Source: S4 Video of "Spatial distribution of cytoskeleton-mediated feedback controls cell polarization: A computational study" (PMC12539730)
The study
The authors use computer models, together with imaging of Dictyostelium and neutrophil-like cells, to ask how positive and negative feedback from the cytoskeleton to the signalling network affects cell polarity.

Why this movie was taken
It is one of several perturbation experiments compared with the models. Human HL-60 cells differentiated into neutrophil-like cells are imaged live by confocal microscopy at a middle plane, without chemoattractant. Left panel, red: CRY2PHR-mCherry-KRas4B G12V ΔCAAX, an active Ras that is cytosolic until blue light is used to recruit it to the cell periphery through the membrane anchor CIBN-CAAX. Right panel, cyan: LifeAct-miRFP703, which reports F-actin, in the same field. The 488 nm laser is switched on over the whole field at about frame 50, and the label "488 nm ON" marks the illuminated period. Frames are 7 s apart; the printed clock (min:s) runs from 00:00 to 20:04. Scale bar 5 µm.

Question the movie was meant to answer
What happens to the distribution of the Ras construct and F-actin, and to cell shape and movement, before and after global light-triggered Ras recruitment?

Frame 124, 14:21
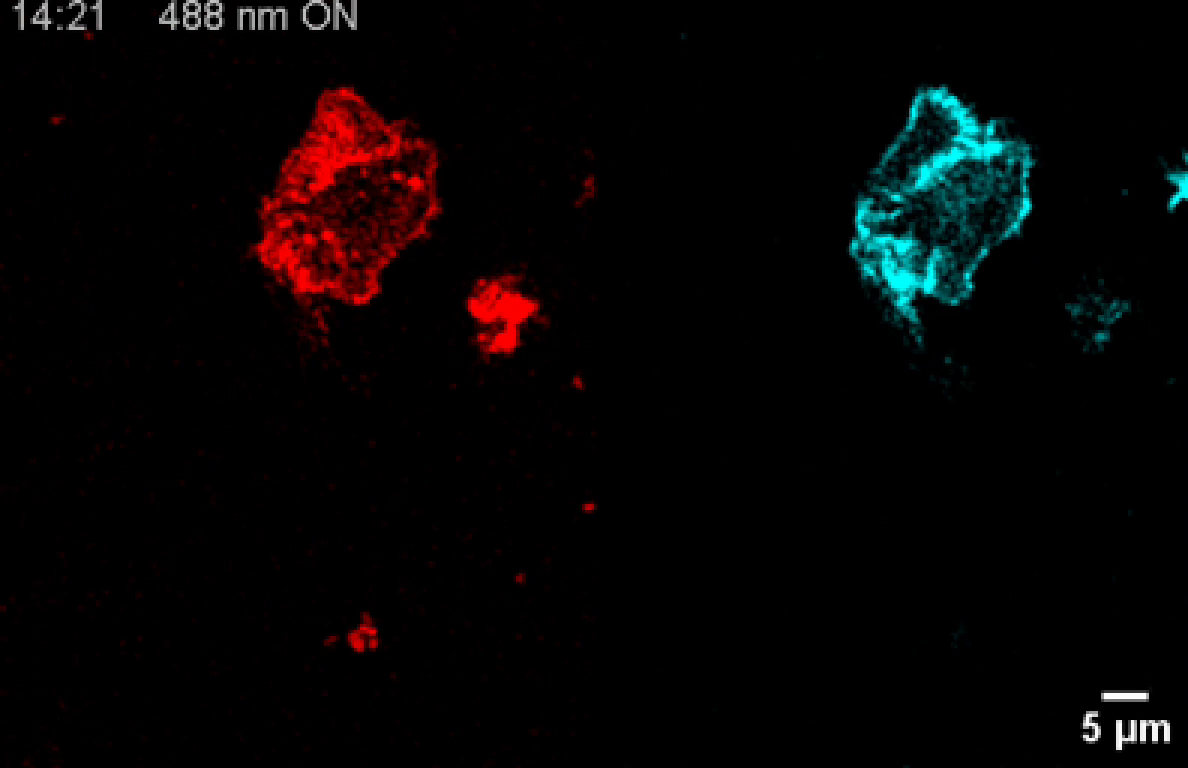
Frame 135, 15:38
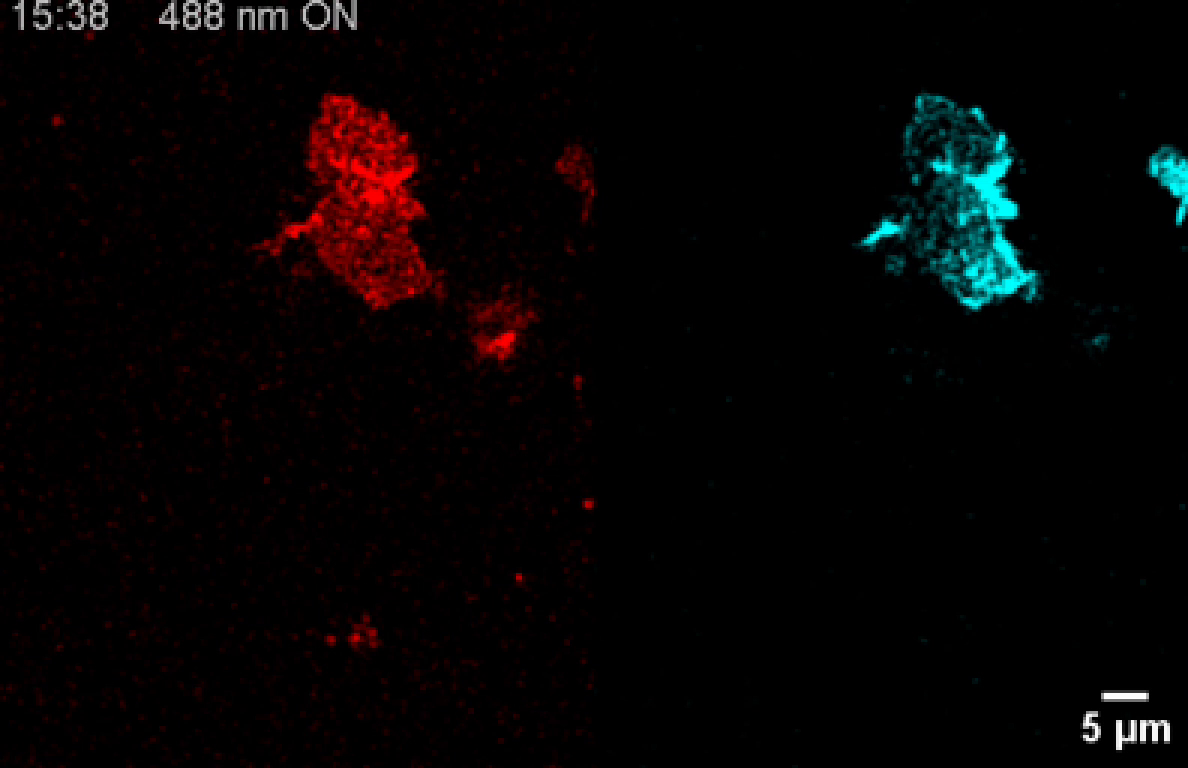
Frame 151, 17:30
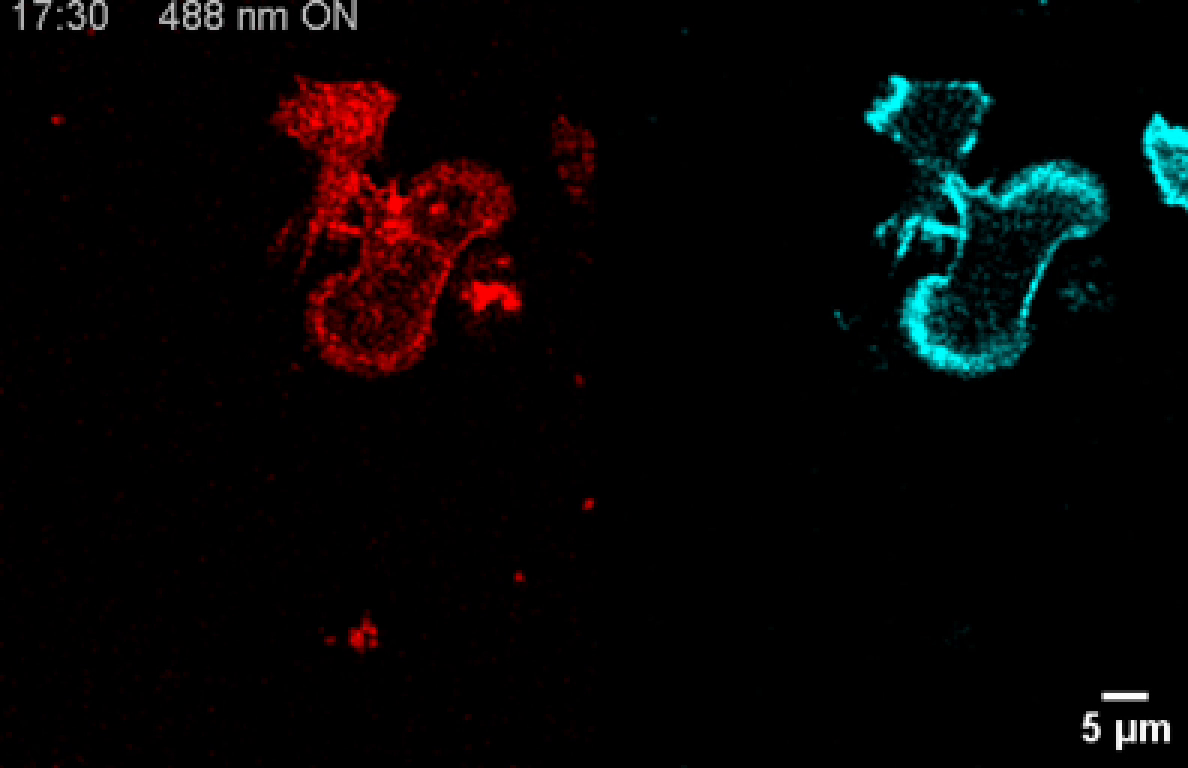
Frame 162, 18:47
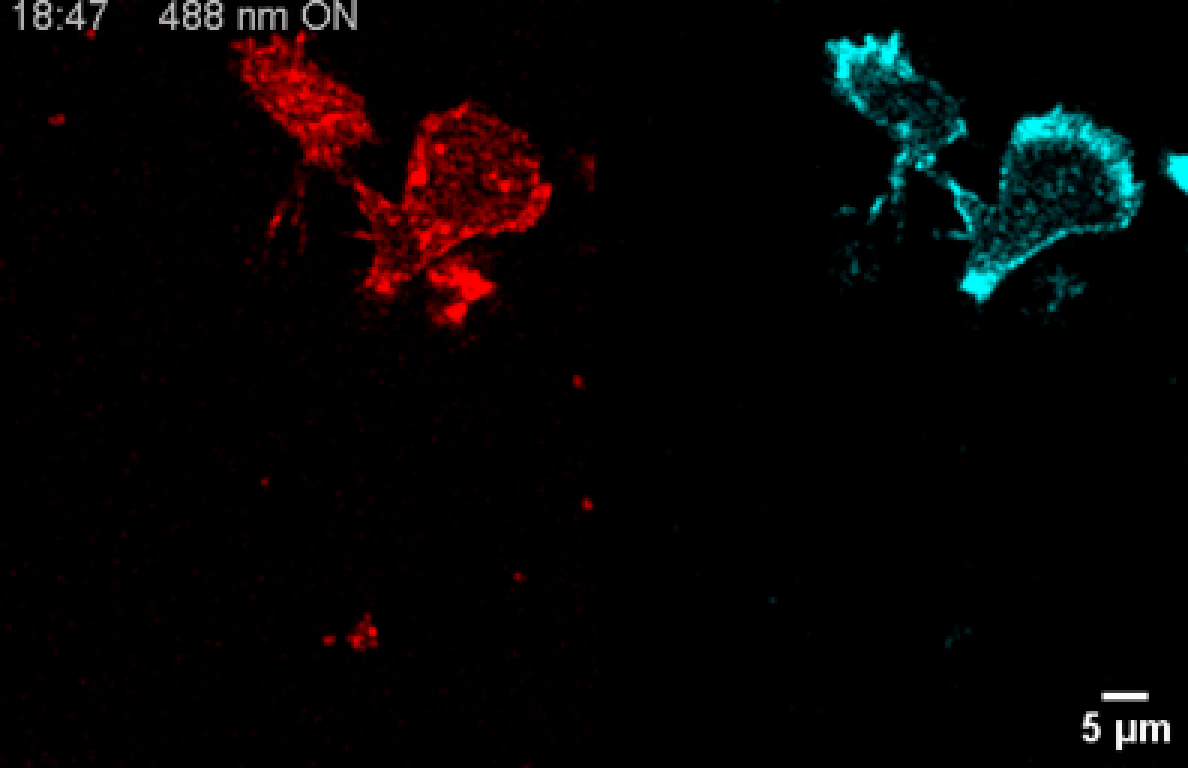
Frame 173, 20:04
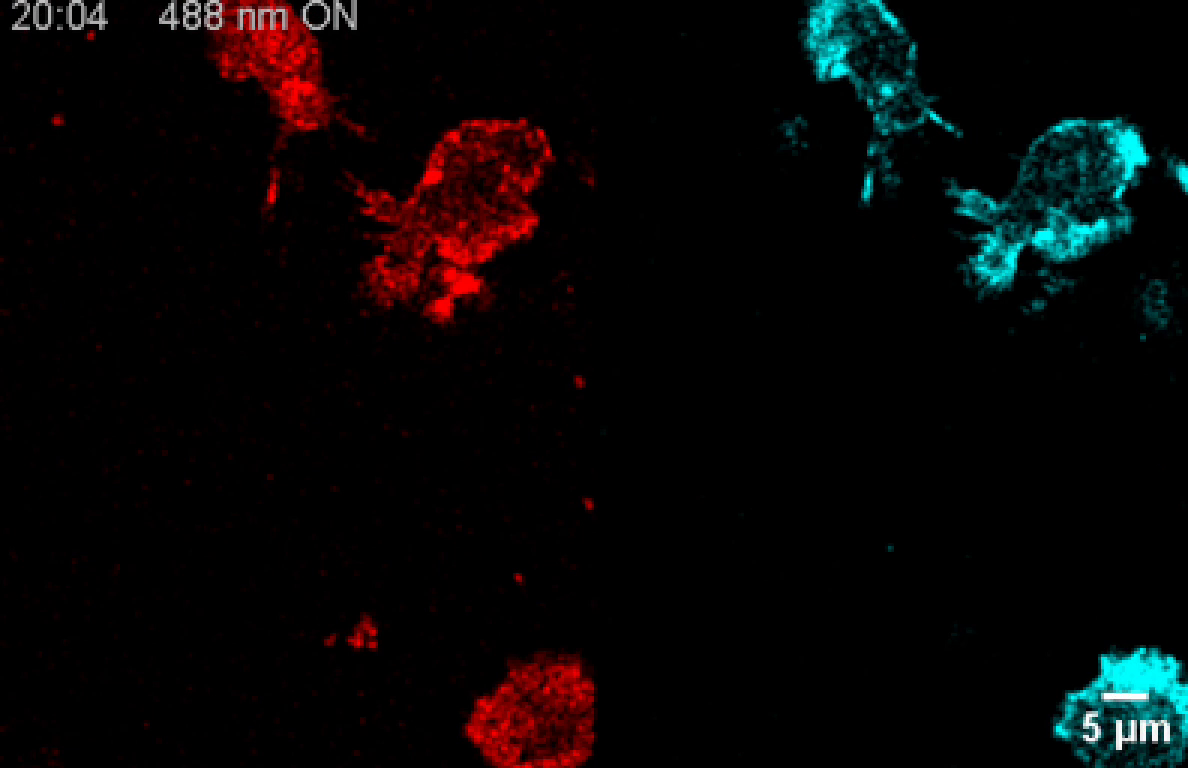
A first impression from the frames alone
The widest front may be split by a physical obstacle, not by Ras or internal competition. Around 16:34 the recruited cell spreads its broad F-actin front up to the Ras-bright remnant. By 17:09 the remnant sits in the notch between two rounded fronts, next to the flank that has turned smooth and actin-poor. My notes credited the split to Ras, local inhibition or tension and did not consider the obstacle. Neutrophil-like cells are known to split their fronts at obstacles, so this 30 µm two-front stretch may be an accidental bifurcation assay.

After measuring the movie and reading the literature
Debris beside a split front: cause unproven
In the one event filmed, a light-activated neutrophil-like cell splits its broad front beside a lump of debris, but in the imaged plane the front thins first several micrometres from the visible debris, so there is no support that debris split it, although contact above or below the plane cannot be ruled out.

What could not be tested comes first: there is one event, in one cell, in one optical plane, with no z-stack and no matched cells without debris or without light. Cause is therefore inferred.

After active Ras is recruited, a neutrophil-like cell spreads a broad front and divides it into two rounded fronts joined by a smooth, actin-thin flank. A red-bright lump ends up beside that flank. The first reader proposed that the lump split the front.

The one available test, the order of actin loss, went against this in 1 of 1 event. At frames 144-145 the visible lump is within 0.5 um of the lower right edge, where the actin band is about 4 um thick. The minimum is already on the right flank, 6-7 um from visible debris. That sector reaches zero dense actin by 147, retracts about 6 um in 35 s, and the thinning later spreads past the lump. Three thresholds and two centres agree.

Four measurements pull the other way. At 140-143 the thinnest band faced the lump, although it refilled on approach. The lump is dim or invisible exactly during 140-147, so distances to visible debris are upper limits. By 143-145 the front had reached the lump's original footprint, and the first-loss site lay an estimated 2 um above it. Contact and loss nearly coincide. The lump was still through frame 132 and about 2 um from its start by 149, then drifted with the cell, so "immobile" is only partly wrong.

Two fronts also appear in the lower cell with no visible object at the site, once before and once after light, and a smooth flank appears in the upper cell. These are weak controls because the lower-cell fronts look like new patches rather than a split front. Three other movies offered no matching encounter in the sampled frames.

I favour ordinary front break-up (50%), keep 25% for debris acting out of plane or by adhesion, and 10% for direct obstacle splitting.

The event is already in the source paper: text plus Fig 7A at +700 s, which is frame 150. There it is credited to Ras and cell-cell contact, in a LifeAct-only panel that nearly hides the lump. The nearest opened paper is PMC10150694, in which a fixed obstacle splits HL-60 fronts; PMC10499897 and PMC10553818 supply mechanisms for obstacle-driven and obstacle-free break-up. What remains is a caution: this illustrated two-front cell sat against a neighbour and beside debris not mentioned in the passages read.

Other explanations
1) Debris acted out of plane, or stuck to the edge and biased where the front broke: about 25%. For: lump dims at 140-147 as the front reaches its footprint, contact and loss nearly coincide, and it later drifts with the cell. Against: the sector nearest the visible lump keeps the thickest actin.

2) Direct in-plane obstacle splitting, as the finder proposed: about 10%. For: early thinning facing the lump at 140-143 and final position in the notch. Against: that thinning refilled as the lump was touched; lasting loss began elsewhere; the edge retracted.

3) Ras recruitment plus contact with the neighbouring cell (authors): about 10% as the sole cause; otherwise compatible with the best explanation. For: the neighbour and tangled fibres are attached at the rear. Untested: no light-off control cell here. Two fronts in one cell also occur before light (1 cell).

4) Focus or display artefact: under 5%. The disturbance at 133-137 ends before the split; reference debris is stable afterwards.

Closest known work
Nearest: PMC10150694 (opened). HL-60 cells split their front on contact with a fixed oval obstacle in channels; two fronts compete and one retracts. Same: cell type, two fronts, single winner. Differs: fixed obstacle, confinement, chemoattractant, no Ras recruitment; here lasting loss starts away from visible debris.

PMC10499897 (opened): Snx33 suppresses actin at inward curvature and contacts in differentiated HL-60. Would be a mechanism for the obstacle reading; untested here.

PMC10553818 (opened): local Rac inhibition destabilises HL-60 fronts; Cdc42-null cells have broad fronts that frequently split. Fits splitting without an obstacle; uses opto-PI3K.

PMC4900667 (abstract only): membrane tension prevents secondary fronts.

PMC12539730 (source, opened): reports the event. Left as new: only the remark that unmentioned debris lies beside the illustrated split.

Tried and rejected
Mask-based segmentation failed on many frames; replaced by ray-based edges. Debris masks that included the cell's red halo were corrected in a check. The nearest-object table merges touching cells and is not used. Repeated frames, and the disturbance at 133-137 as cause of the split, were rejected. My first draft called the lump clearly mobile by 6 um and gave 65% to the obstacle-free account; net displacement by 149 is only about 2 um, and both statements are narrowed here.

